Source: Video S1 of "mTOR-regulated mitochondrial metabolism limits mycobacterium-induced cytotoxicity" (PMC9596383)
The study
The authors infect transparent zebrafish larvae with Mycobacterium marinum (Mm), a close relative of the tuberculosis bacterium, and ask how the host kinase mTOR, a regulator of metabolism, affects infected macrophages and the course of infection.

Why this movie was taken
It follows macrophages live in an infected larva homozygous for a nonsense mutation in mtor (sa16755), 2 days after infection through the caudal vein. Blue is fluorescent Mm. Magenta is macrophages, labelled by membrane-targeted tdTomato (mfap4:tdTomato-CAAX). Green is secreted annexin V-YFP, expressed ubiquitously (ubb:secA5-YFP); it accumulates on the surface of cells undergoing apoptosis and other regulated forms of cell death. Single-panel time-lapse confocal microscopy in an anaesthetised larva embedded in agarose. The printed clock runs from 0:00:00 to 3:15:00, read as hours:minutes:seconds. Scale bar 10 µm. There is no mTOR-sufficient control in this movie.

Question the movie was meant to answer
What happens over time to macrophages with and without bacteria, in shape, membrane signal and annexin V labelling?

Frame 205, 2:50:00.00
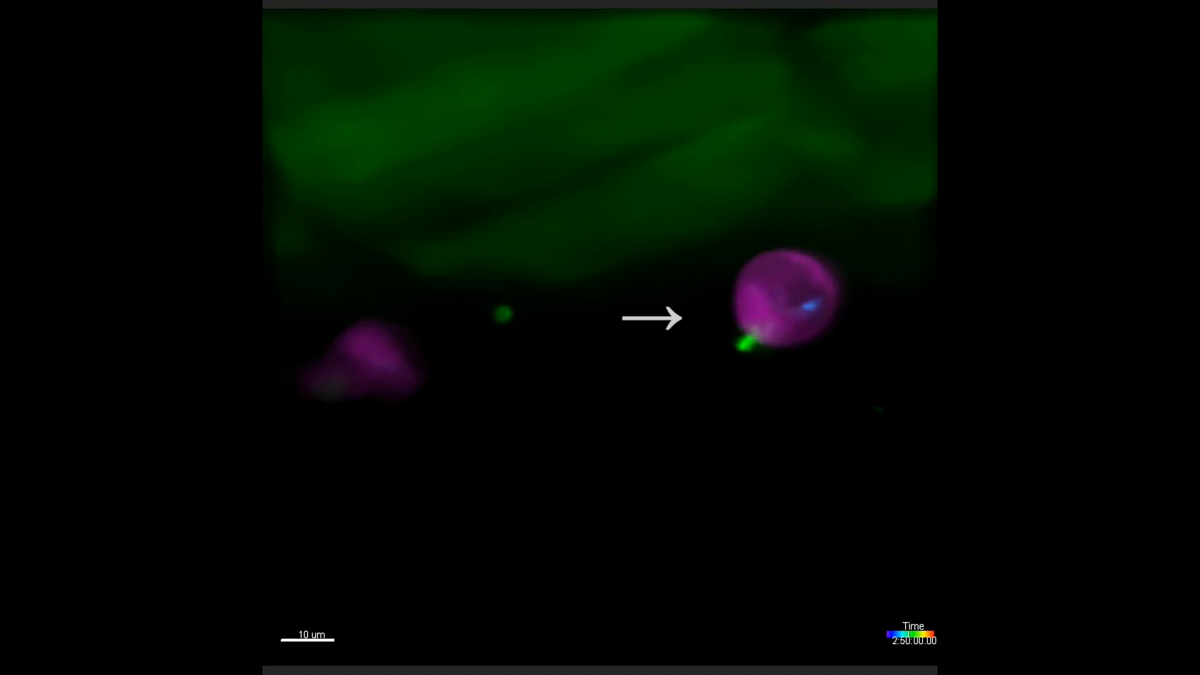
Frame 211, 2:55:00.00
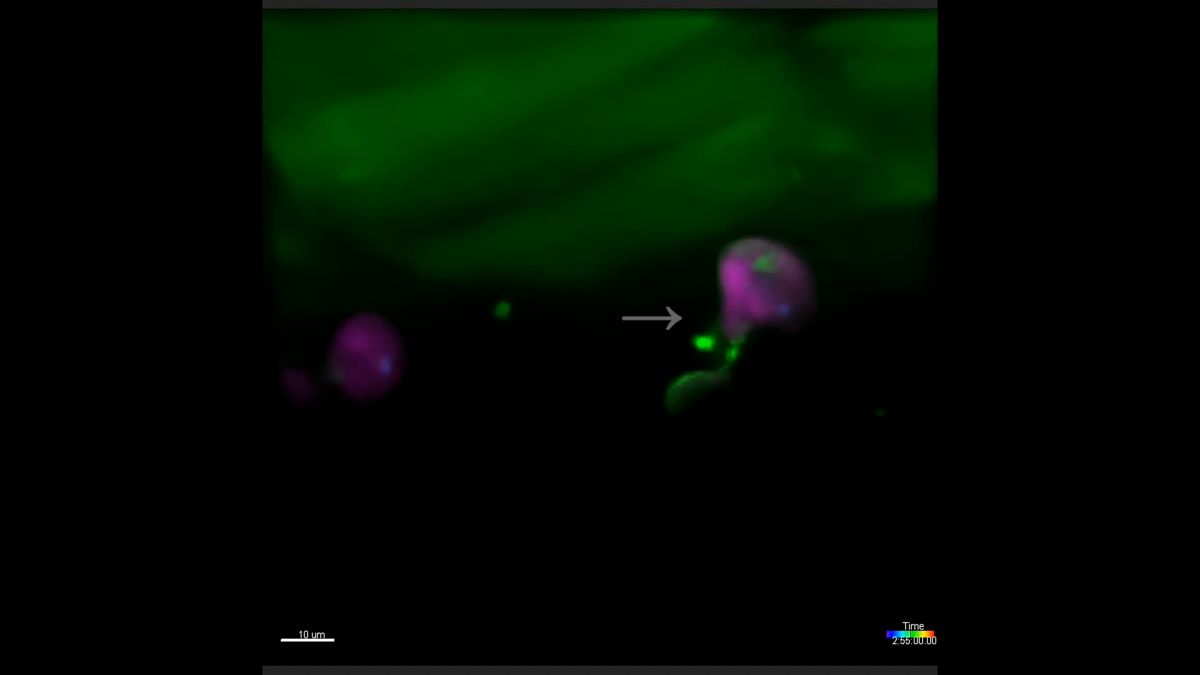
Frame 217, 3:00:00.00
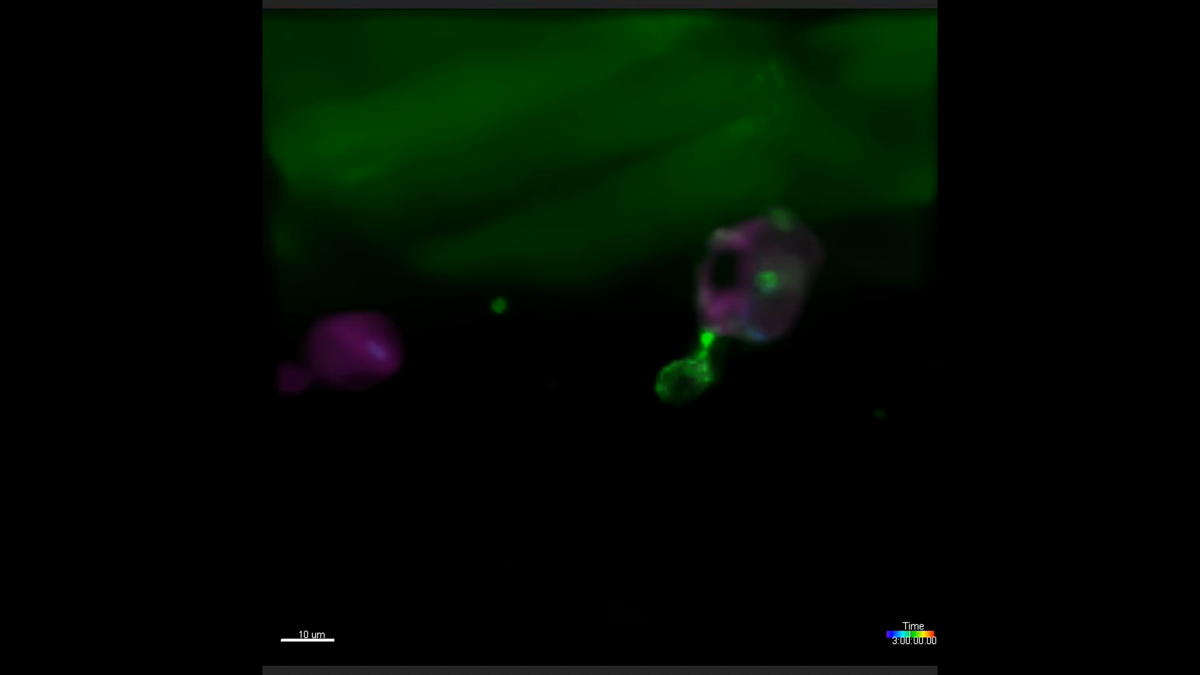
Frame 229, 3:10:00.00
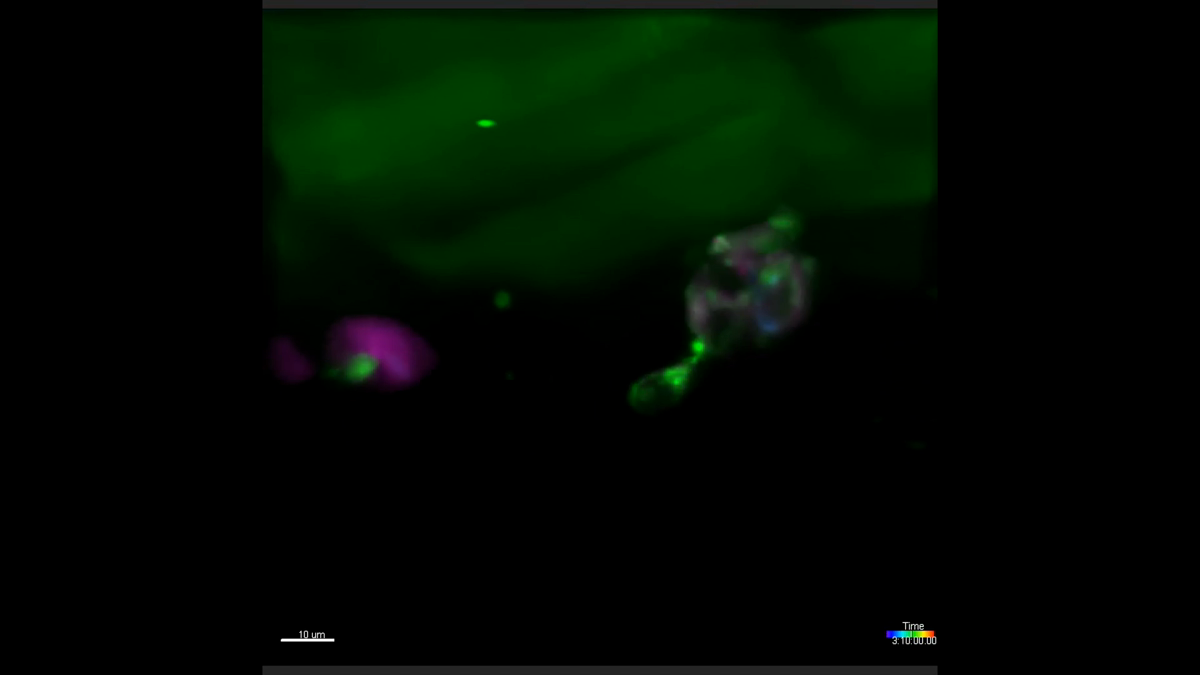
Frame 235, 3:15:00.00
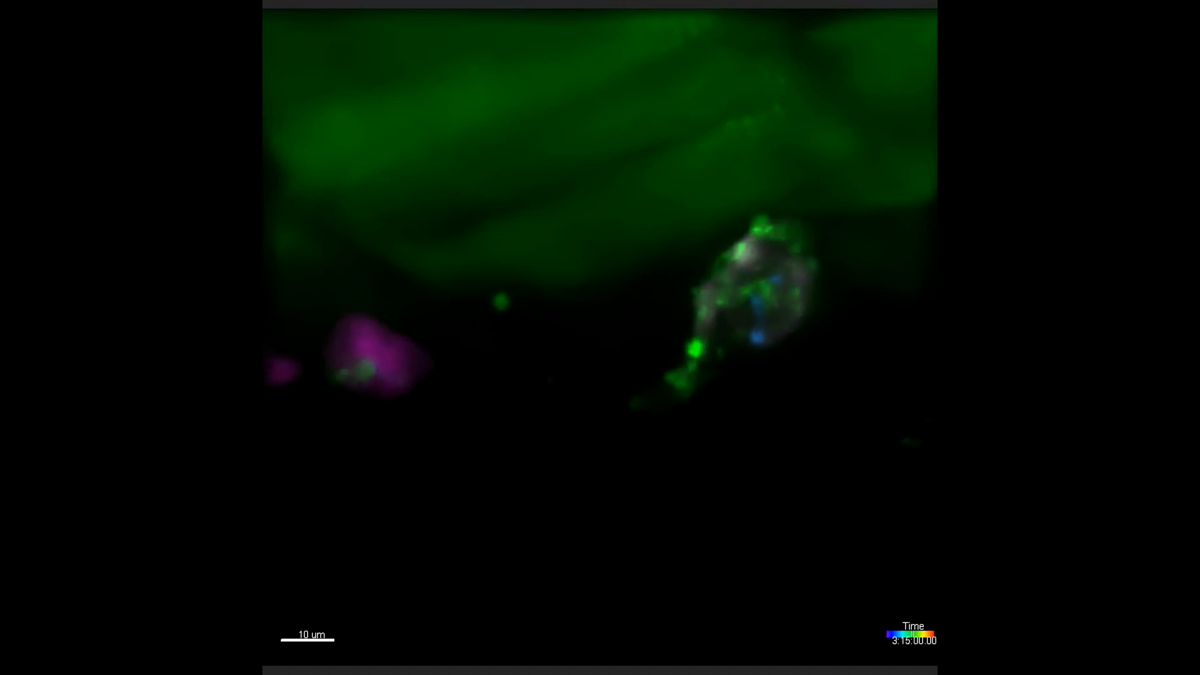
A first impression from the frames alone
The dying macrophage stays linked to a large annexin V-rich, tdTomato-poor balloon by a beaded strand. Frames: at 2:55 a beaded strand runs from the old annexin V pole to a curved sheet. By 3:00 the sheet looks like a closed ring about 10 µm wide. It elongates by 3:05-3:10 and is a tuft with a faint tail by 3:15. It has strong annexin V but little tdTomato-CAAX, although a simple plasma membrane bleb should carry this membrane marker. Established: membrane tubes can pearl into beads, and dying cells can form beaded protrusions or phosphatidylserine-rich balloons. Inference: the cell may have contracted against a stuck pole and drawn out a tube, inflating membrane that excludes or has lost the CAAX marker. Alternatively the balloon is the remains of another cell that had been attached there for hours, which would change the reading of the death.

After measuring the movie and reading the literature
Dying macrophage sprouts a tethered annexin-rich balloon
In the one macrophage seen dying in this movie, a balloon about 12 by 7 micrometres appears beyond one end on a beaded stalk; it binds a death marker strongly and carries only a trace of the macrophage's membrane label.

The claim rests on one balloon, on the one macrophage followed through death, at five real time points; nothing else available can repeat it. Three tests it needs could not be run: raw two-channel stacks, a label for neighbouring cells, and imaging inside the 5-minute gap in which the balloon appears. Its cause is therefore untested.

The structure is real. At 2:55 the infected macrophage has lost its round shape, and a beaded annexin V strand runs from its tapered lower end to a curved sheet. At 3:00 and 3:05 this is a ring about 12 by 7 µm; it narrows at 3:10 and is a tuft at 3:15. Muscle does not move, and the site was dark in the earlier frames checked.

It is poor in tdTomato but not empty. Red-to-green falls from 0.19 to 0.03. Red rises with green at 2:55-3:05, while muscle, a free annexin particle and the old punctum show essentially none; at 3:10 the correlation is gone, and at 3:15 red is near zero. Some macrophage membrane is probably there.

Is it just another bleb? The cell's other blebs also become pale, 0.08-0.09 by 3:15, while the body loses half its summed red by 3:00. But the balloon is paler than all three blebs measured at 3:05 (0.17-0.43) and both at 3:10 (0.16, 0.12), so it is depleted earlier and further. Thickness, haze and display scaling could produce this; so could marker exclusion or another cell's membrane.

Contraction from a stuck pole predicts membrane left at that pole. The balloon's centre lies 11-15 µm outside the former outline and at least 13 µm past the pole, and the punctum has itself shifted. Outward extrusion, or traction, fits better. A second cell is argued against by timing, continuity and faint magenta, but not excluded.

The paper already prints this object: Figure 2D marks it in three panels as an annexin V+ bleb. The text and legend passages read do not discuss the strand, weak marker or earlier annexin pole. Dying monocytes make beaded annexin-positive protrusions, and retracting dying cells leave footprints within their boundary. Annexin V does not tell apoptosis from pyroptosis, so the death mode is not identified.

Four other movies lack the needed markers. My reading: a large tethered death bleb in this one cell, about 75%.

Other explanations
1. Contraction against a stuck pole, leaving a tube or footprint: about 10% as the full explanation. For: red-mask centroid of the body moved 23 px left and 11 px up; body tapers to the strand. Against: balloon is 11-15 µm outside the old outline and the old punctum moved about 8 µm, so no fixed anchor (the punctum's identity across a 5-minute gap is assumed). Outward traction remains possible; untested.
2. Membrane or remains of another, unlabelled cell: about 15%. For: annexin material sat at this pole for nearly 3 h; punctum shows no red and strand almost none at 2:55; balloon paler than the corpse's blebs. Against: site dark earlier, faint magenta, timing, apparent continuity. An annexin-negative unlabelled cell would have been invisible. Needs a second-cell label; not run.
3. Exclusion or early loss of the CAAX marker in the balloon: about 25%, compatible with the main explanation. For: lower ratio than 3 of 3 blebs at 3:05 and 2 of 2 at 3:10. Against: trace present; body and late blebs also fade; thickness and annexin access not corrected.
4. Artefact (bleed, drift, splice): under 3% for the structure.

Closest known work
Nearest: PMC9596383 (source; opened): prints this very balloon as an annexin V+ bleb. Left as new: the strand's beads, marker ratio and position relative to the old pole, in 1 cell.
PMC4490561 (passages read): dying THP-1 and primary monocytes make beads-on-a-string protrusions with annexin V+ vesicles 1-4 µm. Same: beaded strand, annexin V, monocyte lineage. Differs: in vitro, multiple long strands, UV apoptosis, no single 12 µm terminal balloon described in the passages read.
PMC12528690 (passages read): retracting dying cells leave annexin-positive footprints. Differs: within the original boundary; here outside.
PMC12841904 (passages read): large vesicles of apoptotic and pyroptotic monocytic lines both bind annexin V, and their tetraspanins do not mirror the cell surface. Differs: isolated vesicles.
PMC12817897 and PMC11433784 (listings only): beaded apoptopodia or ghosts in infected macrophages; large bubbles in pyroptotic macrophages.

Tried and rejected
Drift or splice: rejected. Balloon already in view: not found at high gain; out-of-plane or annexin-negative presence not testable. Complete absence of tdTomato: rejected at 2:55-3:05, not at 3:15. Retraction from a fixed pole: disfavoured. My own claim that the balloon is simply like the other blebs: narrowed, since it is paler at 3:05 and 3:10. Repeats: not testable. PMC13275888 keyword read: no match. Marker-excluding blebs: no direct match in one search.

